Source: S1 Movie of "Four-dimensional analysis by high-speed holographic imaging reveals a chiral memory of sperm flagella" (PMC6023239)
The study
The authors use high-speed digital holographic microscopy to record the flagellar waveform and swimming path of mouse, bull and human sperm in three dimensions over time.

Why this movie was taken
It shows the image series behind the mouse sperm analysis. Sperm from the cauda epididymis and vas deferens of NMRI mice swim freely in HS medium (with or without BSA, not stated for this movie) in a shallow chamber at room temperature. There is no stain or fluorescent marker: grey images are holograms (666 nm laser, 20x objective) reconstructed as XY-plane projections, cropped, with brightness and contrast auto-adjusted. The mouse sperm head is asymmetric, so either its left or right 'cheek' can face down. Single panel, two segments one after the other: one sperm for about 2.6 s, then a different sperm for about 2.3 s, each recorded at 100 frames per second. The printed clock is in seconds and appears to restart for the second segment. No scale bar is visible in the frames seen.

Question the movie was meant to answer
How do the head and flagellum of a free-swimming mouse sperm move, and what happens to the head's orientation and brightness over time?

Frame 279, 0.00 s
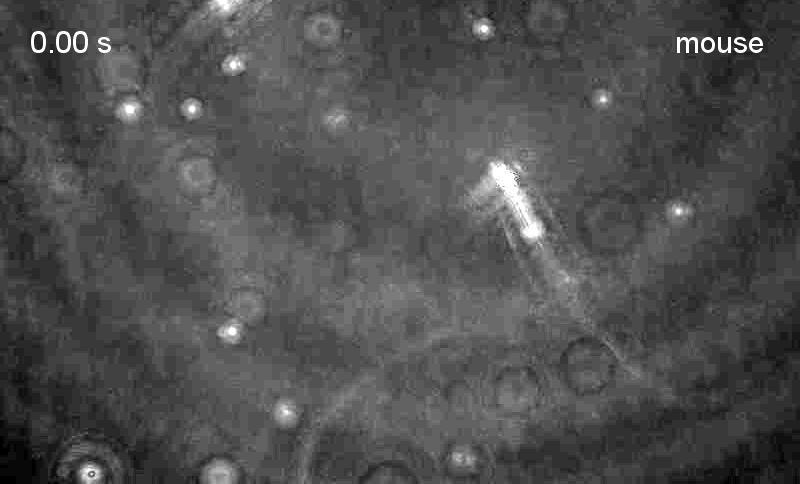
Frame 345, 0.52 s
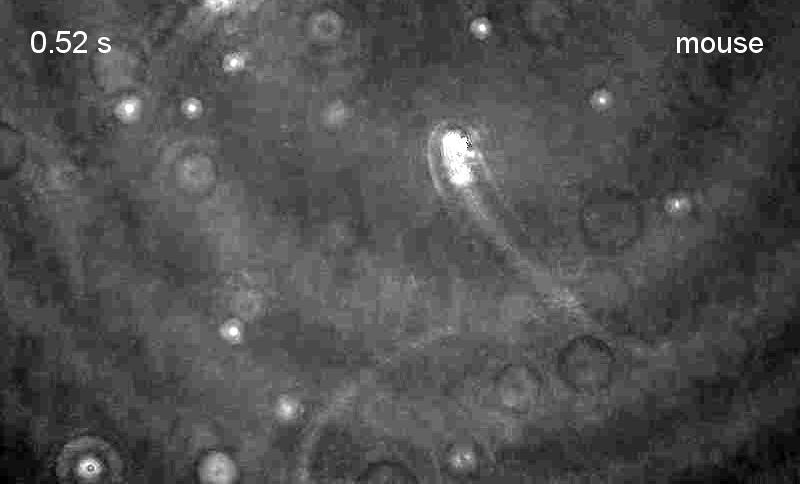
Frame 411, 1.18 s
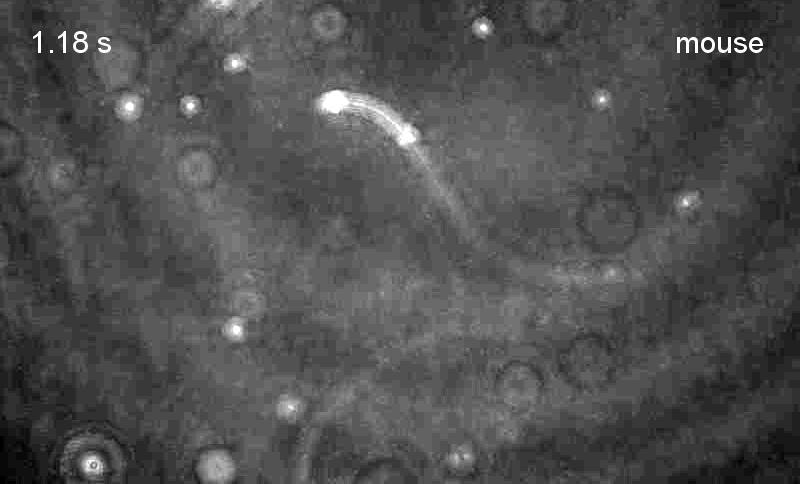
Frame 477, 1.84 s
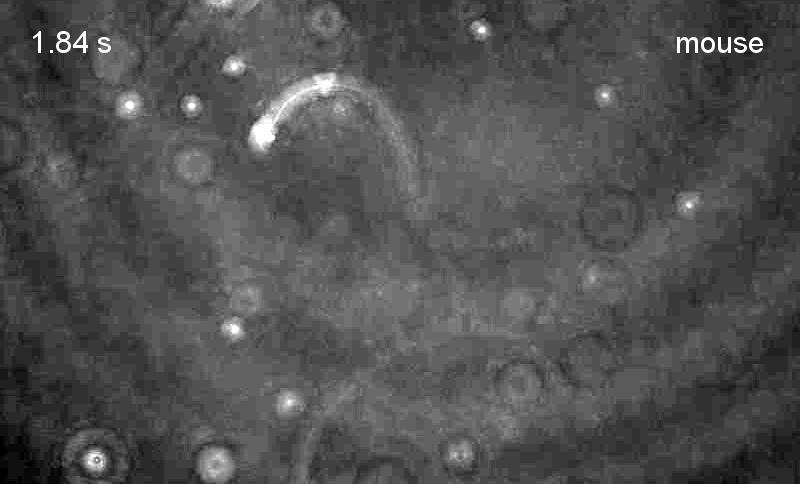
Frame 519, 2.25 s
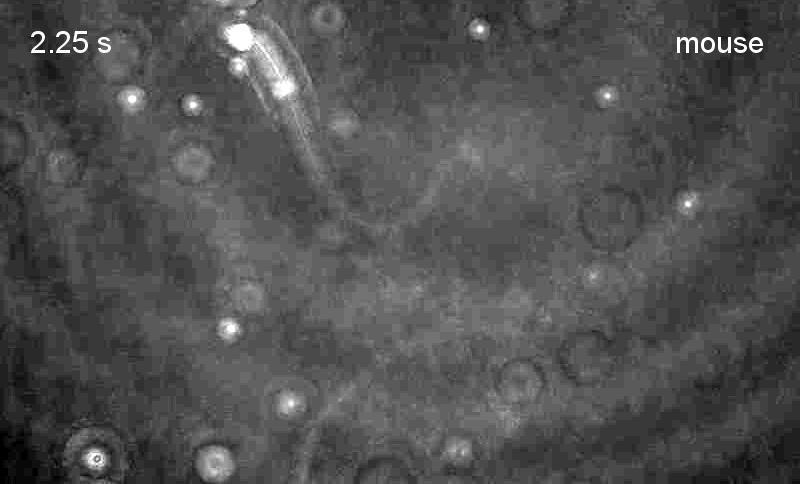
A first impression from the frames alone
Foreshortened views come in two alternating kinds, pointing to an up-down swing once per 0.6 s. Seen: near 0.48, 1.07, 1.66 and 2.25 s a wide hairpin-shaped fringe halo surrounds the head and midpiece. Near 0.78, 1.37 and 1.96 s the head is a compact saturated ball with little halo. Wide fringes also accompany the right-hand bends (0.92, 1.52, 2.11 s) more than the left-hand bends (0.63, 1.22, 1.84 s). Established: defocus widens diffraction fringes. Inference: the front of the cell probably moves nearer and farther once per full left-right cycle, a quarter cycle or so out of step with the sideways bend. That fits a rotating bend plane (rolling or a helicoid beat) and argues against a figure-eight in which height changes twice per cycle. The order of left, one height, right, other height could give the handedness that the projection alone does not.

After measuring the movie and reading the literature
Sperm head swings up and down each roll cycle
In one mouse sperm the fringes around the head and midpiece widened and narrowed about every 0.6 seconds over nearly four cycles, in step with an up-and-down head movement that the authors had already measured and plotted for the same cell.

A rolling mouse sperm should carry its front end nearer and farther from the focal plane. The reader saw two kinds of foreshortened view in the second sperm, a wide hairpin halo and a compact ball, and inferred one up-down swing per 0.6 s.

The pattern is there in this one cell. Front-end length shortens every 30 frames, but the halo alternates over 60. Fringe contrast is high in 4 of 4 windows covering the right-hand bend and early hairpin, and low in 4 of 4 covering the left-hand bend and compact view. Between the foreshortened views alone the contrast differs in 3 of 3 pairs, weakly in the first. The other mouse cell in the movie shows no such rhythm. Static beads do not brighten with it.

The holograms cannot be refocused here, so the optical cause is untested. The authors' head height for this same cell, animated in S4, offers a partial test. It swings mainly once per 60 frames. It peaks as the hairpin view ends in 3 of 3 events, and falls to its lowest level just after the compact view in 4 of 4. Height is lower in wide-fringe than in narrow-fringe windows in all four of each, with r = -0.65, matched or beaten by 2.6% of circular shifts.

Three results count against the reader's version. Heights inside the two foreshortened views overlap (medians -6.8, -4.9, -10.8 against -7.5, -9.9, -10.8). The hairpin halo persists at frames 397-405 while the head is already high. And brief rises at the compact view, in 3 of 4 events, leave a small 0.3 s component, so a figure-eight part is not excluded. Fringe width is thus not a clean height gauge; cell orientation may contribute. A steadily rotating bend plane is also not the authors' reading: they report alternating clockwise and counter-clockwise rolls.

The substance is in the source paper. It states that rolls fall at the top and bottom of head height, plots this cell's height and roll events (Fig 2), gives roll cycles of about 60 frames (Fig 3), and states clockwise paths. Fig 1 and S1 Fig concern other cells; Fig 4 reports the same link in bull sperm. Earlier 2D work tied rolling to the beat, and later holography separates rolling from wobbling in other species. What remains is a loose visual proxy and a small flick that may be tracking error, so I score this low.

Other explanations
1. Halo set by which side of the cell faces down, not by height. For: it switches abruptly near the rolls, and persists at frames 397-405 when the head is high. Against: height differs between wide and narrow windows in 4 of 4 each; fringes also flank the midpiece. Untested directly; about 23% as main cause.

2. Reconstruction plane or contrast changed with the beat. For: authors auto-adjusted contrast. Against: four beads show no comparable brightness swing. Bead area is noisy, with 60-frame amplitude 1.5-6.1 px on 50-239, above the 30-frame value in 3 of 4 beads but only slightly in two, so a small effect is not excluded. About 5%.

3. Height repeating purely every 0.3 s (figure-eight). Against: 0.6 s component 2.5 times (all points) to 4 times (3 points dropped) larger. About 2%. A minor 0.3 s part is not excluded: brief rises at the compact view in 3 of 4 events.

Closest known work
PMC6023239 (source, opened): the nearest. Same cell, height measured directly, rolls tied to height extremes, chirality given. Left as new: only that the fringe halo follows this cycle, and the small rise at the compact view (3 of 4 events), which may be tracking error.

PMC4354980 (opened, passages): mouse sperm roll in step with the beat, with intensity peaks at rolls; 2D, no height.

PMC8249298 (opened, passages): 3D holography separates continuous rolling from back-and-forth wobbling; human and sea urchin.

PMC13288012 (opened, passages): holographic tracking method, includes mouse sperm.

PMC10729817, PMC9502204: search abstracts only.

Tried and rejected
The head centroid track jumped at several frames (e.g. 412-413) and was not used for timing. A first S4 ball tracker failed behind the plotted path; a difference-image tracker replaced it, with three poorly supported steps (349, 435, 436) dropped in a check and several spikes checked by eye. Ball heights at 328-346 are noisy. Alignment of S4 to movie frames assumes equal start and end. Comparing heights only within the two foreshortened views did not separate them. Handedness was not derived from fringes: focus sign is uncalibrated. S6 was not quantified.

